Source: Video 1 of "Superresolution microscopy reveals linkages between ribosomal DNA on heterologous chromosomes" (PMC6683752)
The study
The authors use fluorescence microscopy of human and mouse cells to ask how ribosomal DNA (rDNA) repeats, which in humans sit on the short arms of several different chromosomes, are arranged relative to one another, and what happens to them when cells divide.

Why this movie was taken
It is the untreated reference for movies of cells given topoisomerase II inhibitors. A living human RPE1 cell (hTERT-immortalized) stably expresses eGFP-UBF, a tagged rDNA transcription factor used as a live marker of rDNA loci. No drug is added. Left panel: eGFP-UBF alone, in white, magnified 1.5× relative to the right panel. Right panel: eGFP-UBF in green over phase contrast. Spinning disk confocal, one image every 30 s; the printed clock runs from 0.00 to 104.50 min after the start of imaging. The video legend says single-plane images, but the matching figure legend says the fluorescence is a maximum-intensity projection. Scale bars 10 µm.

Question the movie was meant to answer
How do the UBF-marked rDNA loci behave, and how are they distributed, as an untreated cell goes through mitosis?

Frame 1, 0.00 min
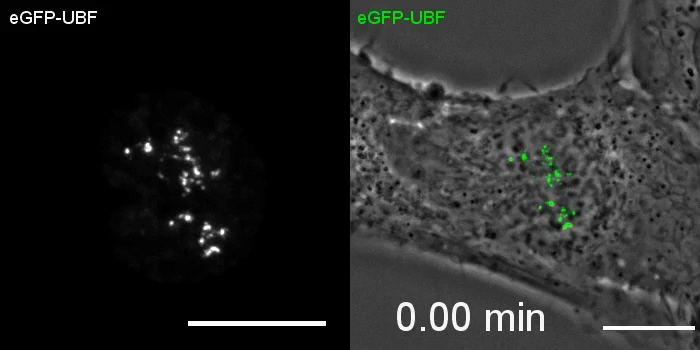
Human rDNA repeats lie in arrays on the short arms of the five acrocentric chromosome pairs (13, 14, 15, 21 and 22). In interphase, arrays from different chromosomes gather in shared nucleoli, where RNA polymerase I transcribes them. UBF binds active repeats and, as known from other work, stays on them through mitosis after transcription shuts down, so eGFP-UBF can track the loci into the daughter cells. Division poses a topological problem: sister arrays, and possibly arrays of different chromosomes that shared a nucleolus, may be intertwined, and topoisomerase II passes one DNA duplex through another to free them. This undrugged cell shows normal behaviour, against which inhibited cells can be judged.

The cell is probably in prophase. It is still flat and spread, and a faint eGFP-UBF haze fills an oval about 12–14 µm across, suggesting that the nuclear envelope still retains unbound protein. Phase contrast shows coarse, thread-like texture there, consistent with condensing chromosomes, and no distinct dark nucleoli, which suggests they are disassembling. The UBF-marked loci form some two dozen beads in a few loose groups, probably reflecting former nucleolar neighbourhoods. Several beads may belong to one array, so the count does not equal chromosomes.

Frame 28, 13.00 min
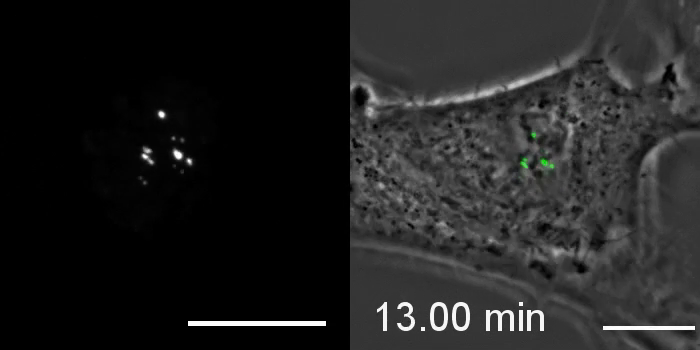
The cell has moved from prophase into prometaphase. Condensation first packs the rDNA: within about 4 min the two dozen UBF beads become roughly ten compact foci, probably as each extended array shortens along its chromosome. Neighbouring arrays may also overlap, and some loci could have left focus. The foci then converge more slowly, from a spread of about 9 µm to about 5 µm, without forming a single mass.

Meanwhile, phase contrast resolves separate chromosome rods, many fanning outward around the UBF foci. This suggests a prometaphase rosette: because rDNA lies close to acrocentric centromeres, kinetochore-microtubule forces probably draw these loci inward while long arms trail outward. Envelope breakdown probably came early in this interval, although the envelope itself is unlabelled.

A faint, irregular haze persists around the foci after rods appear, so the earlier envelope-retention reading is weakened; some UBF may bind chromosomes weakly. No sister arrays have clearly segregated.

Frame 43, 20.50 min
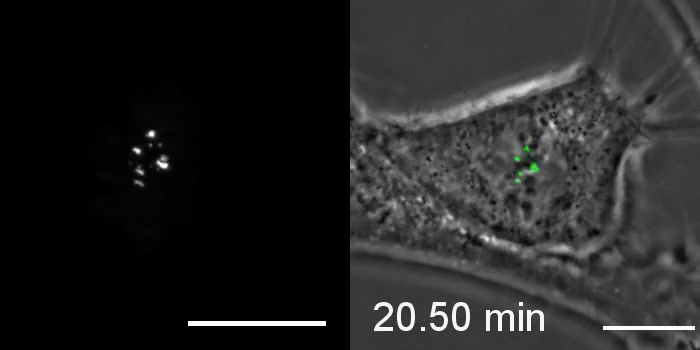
The cell is congressing its chromosomes toward a metaphase plate, and the rDNA travels with them. The outlying UBF focus is drawn in first, shortening the group from about 5 to 3.5 µm by 15.5 min. Its length then merely fluctuates, and its width narrows late, to about 2.5 µm. Chromosome rods that had fanned outward gather into a ragged band through the foci. One rod juts sideways until 19.5 min; it is lost from view at 20 min just as the focal plane shifts, so it may not have joined the band. Kinetochore motors and microtubule attachments probably drive congression, although the spindle is unlabelled.

The foci stay separate and rearrange relative to one another, so their arrays are not locked into one mass; fine DNA links could still persist. The faintest loci show most clearly what a focus is: they appear as two dots of nearly equal brightness about 0.7 µm apart that travel together. These are probably paired sister arrays, already resolved side by side but still held together. The brighter bars and doublets could be the same, or overlapping neighbours.

The haze also narrows, supporting weak UBF binding to chromosomes. The cell margin retracts and its phase halo thickens, consistent with mitotic rounding. No sister sets have separated.

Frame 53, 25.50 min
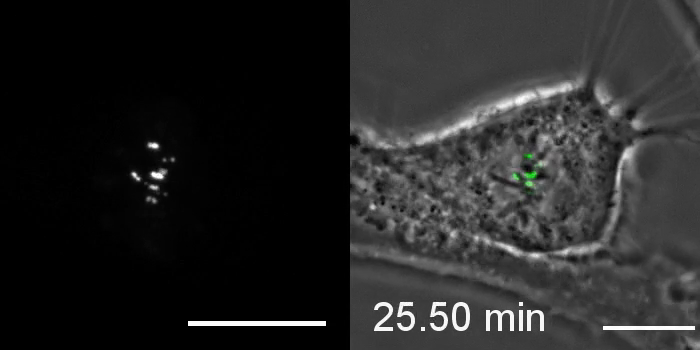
The cell now holds its chromosomes in a metaphase-like arrangement, and the rDNA moves within the plate without yet dividing. By 21.5 min the chromosome band is nearly upright and the main UBF foci line up along it, about 2 µm wide. From 23 min they spread back to about 3 µm across while staying roughly 4 µm long. This loosening is probably individual chromosomes shifting along the spindle axis as their kinetochore microtubules grow and shrink, although rotation of the plate could contribute.

The paired-sister reading strengthens as the cell bi-orients its chromosomes. The focus at the end of the group changes from a round spot to a doublet, and several faint pairs keep a spacing of about 0.7 µm, equal brightness and an axis lying across the plate. Such matched pairs are hard to explain as chance neighbours, and in fixed human metaphase cells UBF-loaded arrays mostly appear as double dots, one per sister (PMC2475583). Cohesion or residual intertwining probably holds each pair together against opposing pull. The brightest bar may still combine several arrays.

A dark rod projects sideways from the plate at 24.5 and 25.5 min, probably a long chromosome arm, so alignment is imperfect. No two sister sets have moved apart, so anaphase has not visibly begun.

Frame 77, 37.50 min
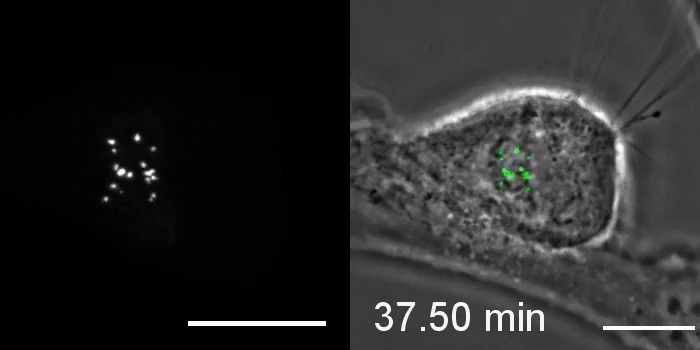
The cell has entered anaphase, and its rDNA now divides into two sister sets. Until 36 min it is still in metaphase: the UBF foci narrow to about 1.5 µm across, widen to about 3 µm by 33.5 min and narrow again, so the chromosomes keep shifting along the spindle axis. Long arms keep projecting sideways from the plate, still visible around 34 min, while the kinetochore-proximal rDNA stays aligned.

The paired dots hold about 0.7 µm spacing until 36 min, part to about 0.9 µm at 36.5 min, and by 37 min nearly every locus has split. By 37.5 min some 16–18 foci form two facing groups about 2.5 µm apart with roughly mirrored patterns. The earlier doublets were therefore sister arrays, and almost all part within a minute. Separase has probably cleaved cohesin, letting shortening kinetochore microtubules pull the centromeres, and the nearby rDNA, poleward.

A couple of foci sit nearer the midzone, perhaps slightly late-separating arrays. No UBF-marked strand visibly joins the groups, suggesting topoisomerase II has largely freed the sisters, although UBF-free DNA threads would be invisible. No cleavage furrow is evident.

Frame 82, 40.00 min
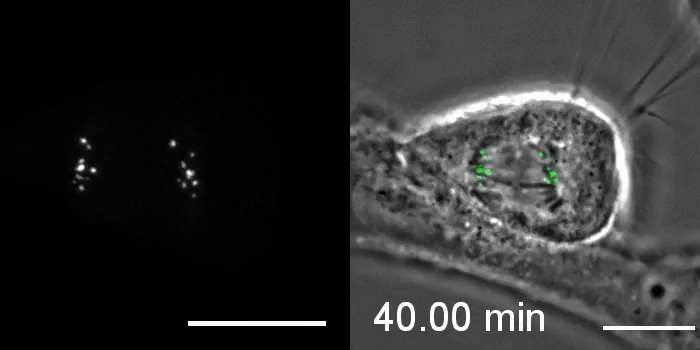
The cell is carrying its two rDNA sets poleward in mid-anaphase. The UBF-marked groups separate from about 2.5 to 7.5 µm, each moving roughly 1 µm/min. Kinetochore-microtubule shortening (anaphase A) probably combines with spindle elongation (anaphase B), but unlabelled poles prevent separating them.

Both sets keep roughly seven or eight foci in a similar layout, supporting approximately even partitioning of visible rDNA. That count is close to the eight acrocentrics with substantial rDNA reported in RPE1 cells, where one chromosome 22 lacks it and one chromosome 15 has very little (PMC7229746), though overlap makes the match approximate. Each set has a focus on its midzone side that keeps pace with the rest, so the earlier "late-separating" foci are better read as loci lying slightly behind, not held back. No UBF-marked strand spans the gap, consistent with resolved rDNA links.

Chromosome arms trail behind the UBF foci as dark rods. At 40 min, when a focus shift makes them briefly sharper, two UBF-free rods face each other across the midzone with about 1 µm between their tips. They are probably long sister arms; a fine chromatin link across that gap is possible. No cleavage furrow is evident.

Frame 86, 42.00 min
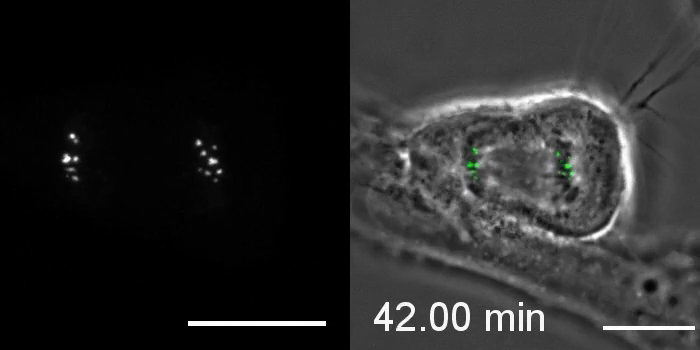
The cell is passing from mid- to late anaphase and starting cytokinesis. Its two rDNA sets move from about 7.5 to 10 µm apart, each at roughly 0.6 µm/min, slower than before. Kinetochore-microtubule shortening may be finishing while spindle elongation continues, although the poles remain unlabelled.

Each set also shortens across the spindle, from about 3.7 to 3 µm, probably as chromosomes converge toward their pole and compact. The foci remain distinct and largely keep their layout.

The long arms that faced each other at 40 min draw back toward their own sets. Their gap is clearly wider at 40.5 min, though a focus shift falls between those images; one arm then shortens steadily in unchanged focus to 42 min. This retraction argues against a lasting chromatin link. No UBF-marked strand spans the midzone, although fine DNA threads would be invisible.

By 42 min the cell margin dips between the sets, most clearly on the free side, marking early furrowing. Midzone signals probably activate RhoA there, assembling a contractile actomyosin ring.

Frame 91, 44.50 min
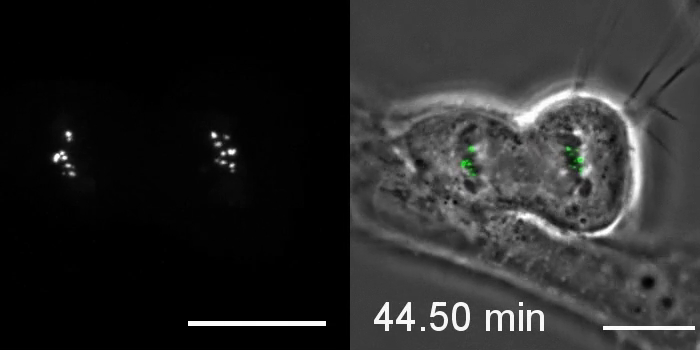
The cell is in late anaphase and its cytokinetic furrow is now clearly ingressing. The notch on the free side deepens and sharpens steadily from 42.5 min, while the margin facing the neighbouring cell curves inward more gently. Contact or adhesion there may resist the contractile ring. The furrow lies about midway between the chromosome sets, as expected if midzone signals position it.

The UBF-marked sets separate from about 10 to 11.6 µm, each moving only about 0.3 µm/min, so poleward movement is slowing further. Spindle elongation probably contributes most of what remains. Each set keeps roughly seven or eight distinct foci and stays about 3 µm long, so its earlier shortening has largely stopped.

The trailing arms shorten into more compact masses. Dark UBF-free chromatin flanks the foci in each set, perhaps larger chromosomes lying peripherally around the small acrocentrics. No UBF-marked strand crosses the furrow plane, and nuclear reassembly is not yet evident.

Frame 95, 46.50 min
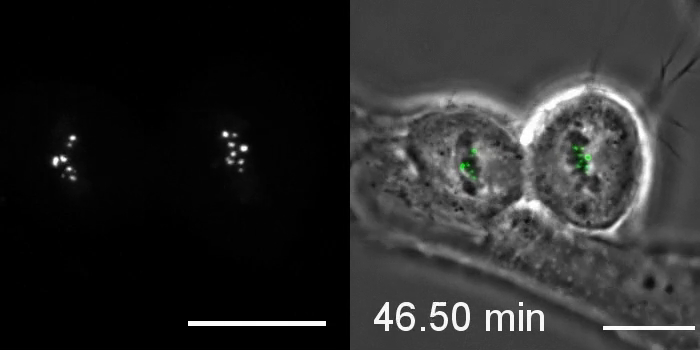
The cell is cutting itself in two: the contractile ring, probably driven by myosin II on actin, narrows the bridge between the daughters from about 9.5 to 6.5 µm in projection within 2 min. From 45.5 min the margin facing the neighbouring cell also bends into a sharp notch, so contact there only slowed or softened the furrow rather than blocking it. Granular cytoplasm, probably the neighbour's, bulges into this notch, as if adhesion keeps it attached. By 46.5 min a pale strip separates the two rounded daughter edges, probably membrane curving inward above or below as well; a broad bridge may still join them, so abscission is not implied.

The rDNA sets separate only from about 11.6 to 12.3 µm, so anaphase movement is nearly finished. Each keeps roughly seven or eight distinct UBF foci within compact chromatin about 3 µm long. No UBF-marked strand crosses the closing furrow, consistent with cleanly segregated rDNA. Neither nucleus has visibly reassembled.

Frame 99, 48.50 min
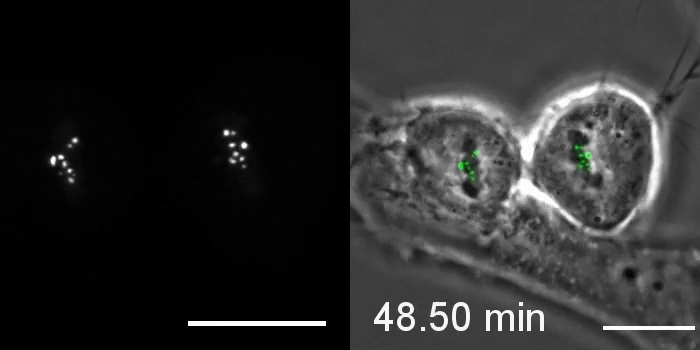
The cell is completing furrow ingression: the daughters' bridge narrows from about 6 to 2 µm in projection. The first half-minute is fastest and closure then slows, perhaps because the contractile ring now compresses densely packed midzone microtubules, although neither is labelled. The notches advance from both sides, so contact with the neighbouring cell no longer visibly holds back its side. The more rounded daughter tapers toward the bridge, and a bright phase edge extends along its margin facing the neighbour, suggesting partial detachment there. The pale strip shrinks with the bridge, but the daughters still touch, so abscission is not shown.

The rDNA barely moves, with the sets about 12.4 µm apart, so poleward movement has essentially ended before the bridge closes. Each keeps roughly seven or eight separate UBF foci, with only small shifts, beside compact dark chromatin. No UBF-marked strand enters the bridge, so no visible rDNA lies in the path of cytokinesis. The arrays have not yet merged, and no nuclear outline or nucleolus is evident.

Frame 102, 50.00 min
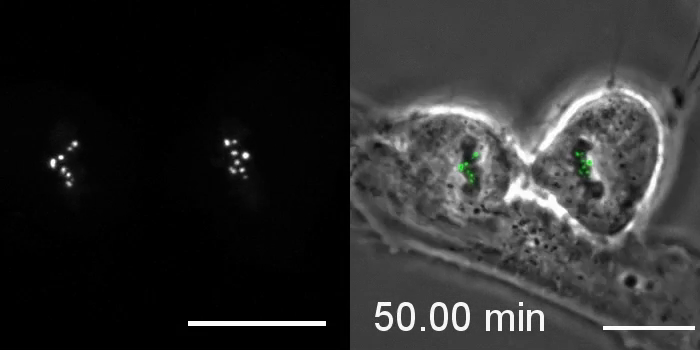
The cell's furrow has closed about as far as it visibly will for now: the daughters stay joined by a bridge about 2 µm wide in projection. The contractile ring has probably met the bundled midzone microtubules that become the midbody, as in other animal cells, though neither is labelled.

The daughters instead change shape. The more rounded one loses its round outline from 49.5 min and becomes teardrop-like, and by 50 min its sister also tapers straight into the bridge. The cortex is probably relaxing from mitotic rounding as adhesion and bridge tension reshape it. This may be the start of re-spreading, although a focus shift at 50 min contributes to the sister's softer margin.

The rDNA sets stay about 12.5 µm apart. The teardrop-shaped daughter's set shifts by roughly 0.6 µm parallel to the furrow plane, with its layout intact, so it is probably carried with its cell. Each set's foci remain separate, with no visible nucleolar regrouping, nuclear outline or abscission.

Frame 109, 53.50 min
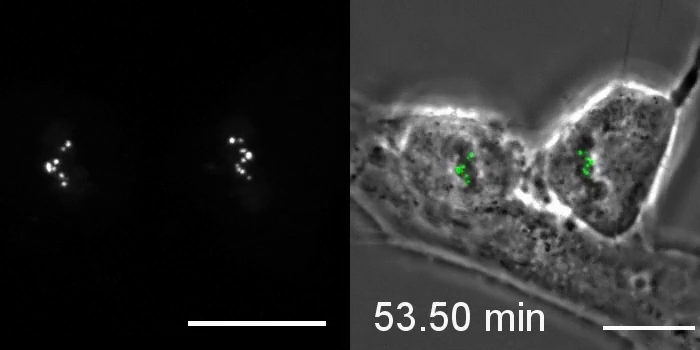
The daughters are leaving mitotic rounding and re-spreading. From about 51.5 min the teardrop-shaped daughter becomes angular, with straightening edges between corners; one meets a dark process outside the cell and another a thin fibre, suggesting that adhesions pull as the cortex relaxes. Its phase halo thins as it flattens.

The furrow region changes too: from 51 min pale daughter margins flank a strip about 2–3 µm wide containing granular material, and the narrow waist fills out. This is probably thin membrane or small protrusions spreading around the bridge, since the separate margins argue against furrow regression. The bridge itself is now obscured, so abscission cannot be judged.

The rDNA sets stay about 12.5 µm apart, then part to roughly 13.3 µm, mostly by 53.5 min, probably carried by the spreading cells. Some foci within each set lie closer together, but most remain distinct, so nucleolar regrouping is not established. The flanking chromatin still looks dark in phase, but the weak UBF signal coating it begins to broaden, from about 2.8 to 3.1 µm in one daughter and 3.5 µm in the angular one. This is probably the first chromatin decondensation; no clear nuclear outline is visible.

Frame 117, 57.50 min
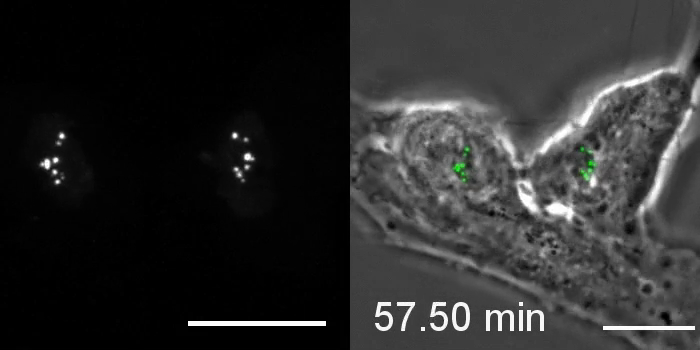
The daughters are spreading further, unevenly, while their nuclei begin to re-form. The angular daughter stretches toward the dark process outside the cell, probably as adhesion-anchored actin protrusion replaces the mitotic cortex. Its rounded border over the neighbouring cell loses its sharp edge by about 55–56 min, consistent with thinning and overlap, and its free margin lengthens. Its sister keeps a rounder outline. The granular strip between them persists until about 56 min, then narrows to a close contact by 57.5 min, perhaps as blebs or protrusions retract. A short dark band joins the daughters there, but no midbody is identifiable, so abscission remains undecided.

The rDNA sets stay about 13.4 µm apart. Each still shows about seven or eight separate UBF foci over roughly 3 µm, so the earlier tightening was not the start of lasting regrouping.

The UBF haze on the chromatin, 7–8 µm long, widens from about 3 to over 4 µm in both daughters, and the nuclear-to-cytoplasmic ratio begins to rise above 4 as flanking chromatin looks less dark. Decondensation with early nuclear import probably explains this together. In the angular daughter a small bud of haze points toward the sister, perhaps a trailing arm left outside the main chromatin mass.

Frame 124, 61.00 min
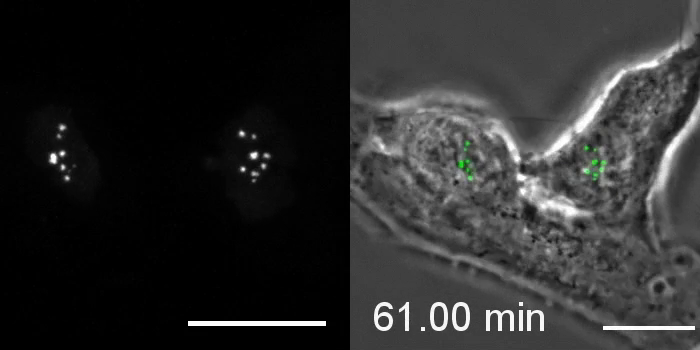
The daughters are rebuilding their nuclei as they leave mitosis. In the angular daughter, the UBF-marked loci fan out from a narrow strip about 1.2 µm wide to a cluster about 2 µm wide, mostly by 59.5–60 min, while its length reaches about 3.5 µm. The surrounding UBF haze widens too, from about 4.6 to 5.8 µm. Wider spacing suggests chromosomes decondensing and the nucleus expanding, although cell flattening could also spread the loci.

In both daughters the faint cytoplasmic UBF signal falls while the haze over the chromatin holds or rises, taking the nuclear-to-cytoplasmic ratio from about 4.5 to nearly 6. Import through a re-formed envelope is the likely cause, although cell thinning would also dim the cytoplasm. The sister's haze stays about 4 µm wide and its foci change less. The arrays have not begun lasting nucleolar regrouping, and no nucleolus or crisp nuclear outline is visible.

The angular daughter extends further toward the dark process, its free margin bowing inward between anchored ends, as expected when cortical tension pulls against adhesions. Its sister's halo softens, suggesting it is flattening as well. The rDNA sets move from about 13.4 to 13.8 µm apart. The daughters remain in contact, and abscission is still undecided.

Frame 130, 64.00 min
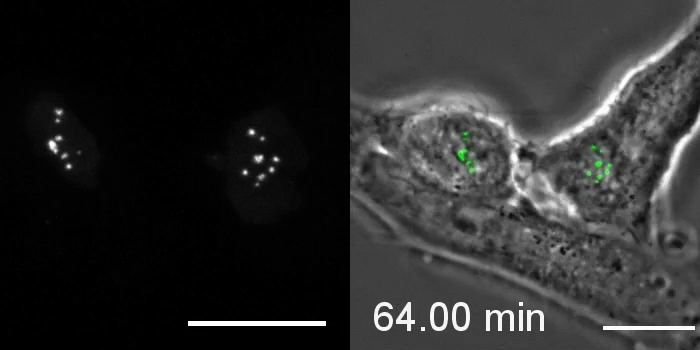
The daughters are pulling apart along their shared border while their nuclei continue to reassemble. From about 62 min the bright seam between them widens into a pale strip roughly 2–3 µm across, containing rounded, membrane-bounded compartments. Blebs or thin protrusions probably fill this space as each cell spreads its own way. A small dark connection persists at the free end of the seam, possibly the intercellular bridge, so abscission is still undecided.

In the angular daughter, the corner in the free margin smooths into a long taut edge, consistent with cortical tension between anchored ends. The rDNA sets part from about 14 to 14.5 µm, and the sister's set shifts about 1 µm with its UBF haze, so the loci move with their nucleus.

The angular daughter's haze now has a broad, lobed boundary, supporting a re-forming nucleus around incompletely merged chromatin, although the envelope is unlabelled. A bud about 1.5 µm long still points from it toward the sister; the envelope may have enclosed a chromosome arm that trailed toward the midzone in anaphase. Its foci remain separate. Two neighbouring foci in the sister nearly touch, too little to show nucleolar fusion.

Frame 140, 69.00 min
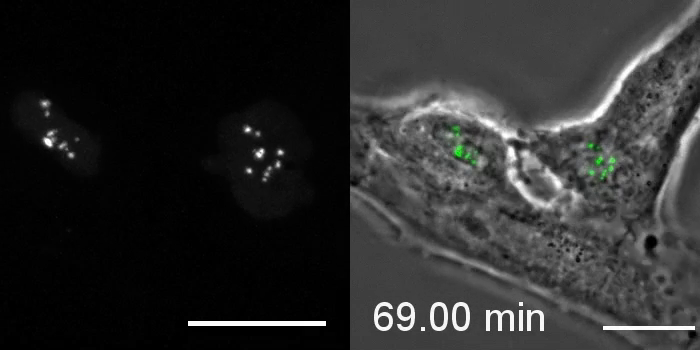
The daughters continue flattening into interphase shape, while their rDNA still waits in separate foci. The angular daughter's free margin spreads outward next to the seam, filling much of the notch left by the furrow, probably by actin-driven protrusion. Its sister's rounded border over the neighbouring cell fades, consistent with thinning and overlap.

Between them, the granular compartments thin out and by 68–69 min a clearer, bright-rimmed gap about 4 µm wide remains, probably as blebs or protrusions retract. The daughters still meet at its free end, where the small dark connection is a compact spot around 65–66.5 min and draws out into a thinner bar by 68–69 min. It could be the midbody and its bridge, stretched as the cells spread; nothing shows it cut.

The sister's foci and UBF haze tilt together by roughly 15° and shift about 1 µm, supporting a coherent nucleus turned by its reshaping cell. That haze becomes longer and narrower without gaining area, so this nucleus is mainly reshaped. The angular daughter's haze enlarges from about 40 to 46 µm², consistent with nuclear expansion, and both nuclei gain UBF signal over the cytoplasm. Each set keeps its layout, about 15 µm from the other, with no lasting fusion of foci or distinct nucleolus.

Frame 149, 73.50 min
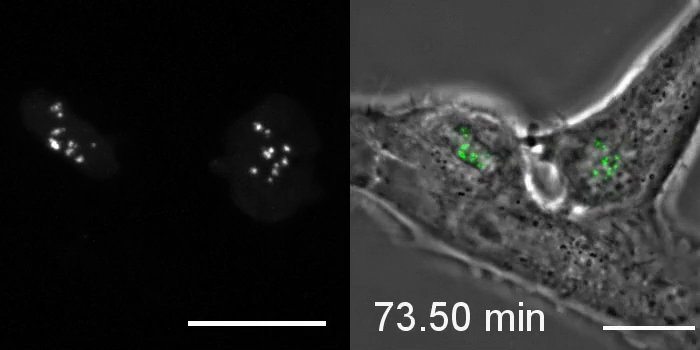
The daughters remain joined while the presumed intercellular bridge becomes more conspicuous. The dark connection at the free end of their border stays a short bar between them until about 72 min, then becomes a compact body about 1–1.5 µm across by 72.5–73.5 min. A midbody, with densely packed antiparallel microtubules, is the likely identity, though unlabelled. A second dark dot beside it could be shed membrane or debris. The bright-rimmed gap shortens from about 7 to 5.5 µm and rounds up, mostly as the body compacts, probably as the spreading margins close around it.

Both UBF hazes lengthen slightly, from nearly 9 to a little over 9 µm, supporting continued nuclear expansion. In the angular daughter's sister, one outlying focus moves about 0.7 µm from the brightest focus, as decondensing chromatin could allow. Otherwise each set keeps its layout, about 15 µm from the other; no rDNA fusion or distinct nucleolus is evident.

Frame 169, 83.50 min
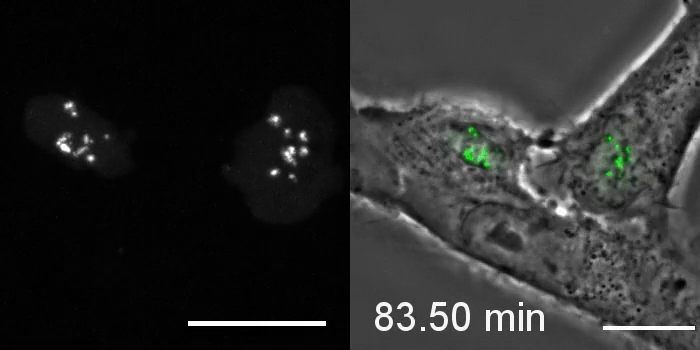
The daughters' nuclei now look increasingly like early G1 nuclei. The angular daughter gains a smoother oval phase boundary by about 80 min, while its UBF haze lengthens from about 9.3 to 10.3 µm. Its sister's haze widens by nearly 1 µm. Together these support envelope enclosure, nuclear import and chromatin decondensation. A focus shift at 75 min, which also brings the neighbouring cell's nucleus into view, may contribute to the phase outline but not to the fluorescent haze.

Some rDNA neighbourhoods tighten. In the angular daughter, central foci form a closer, brighter group; in its sister, two foci about 1 µm apart become an almost continuous arc. This may be early nucleolar regrouping as Pol I transcription resumes, though projection overlap is possible. The neighbour has a large dark nucleolus; the daughters show only small dark patches near some foci.

The gap and the presumed bridge both look longer and thinner at 75 min, but the focus shift at that moment could account for this, so reopening is not established. In steady focus afterward, the thin bar thickens into a dense body about 1.5 µm long by 80–83 min, strengthening the midbody reading, and the angular daughter spreads into the gap from 80 min. Abscission is not shown.

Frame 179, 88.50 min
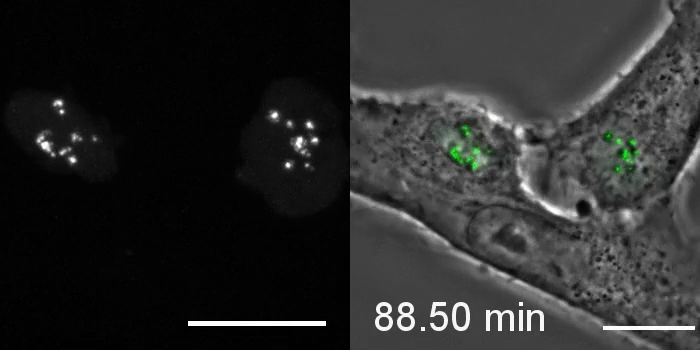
The daughters keep spreading apart as early G1 cells, and their rDNA neighbourhoods travel with the nuclei. The sets part from about 15 to nearly 17 µm. In the angular daughter, the UBF foci and haze also turn together by roughly 15–20° with the layout largely kept, so the nucleus probably rotates as a unit, perhaps through cytoskeletal forces on its envelope. Nuclear growth now differs between the daughters: the angular daughter's haze has nearly stopped enlarging, while its sister's widens from about 4.3 to 4.9 µm, catching up as decondensation, flattening or both continue.

The angular daughter's central group and its sister's arc persist, as expected for early nucleolar regrouping, but they do not tighten further. Neither nucleus shows a large dark nucleolus like the neighbour's.

By 87 min a smooth, thin zone with faint streaks occupies the space between the daughters, probably the angular daughter's ruffling lamella, although bare substrate could explain part of it. The presumed midbody remains dense until 87.5 min, then looks fainter at 88.5 min. Its appearance has varied before, so abscission is still not shown.

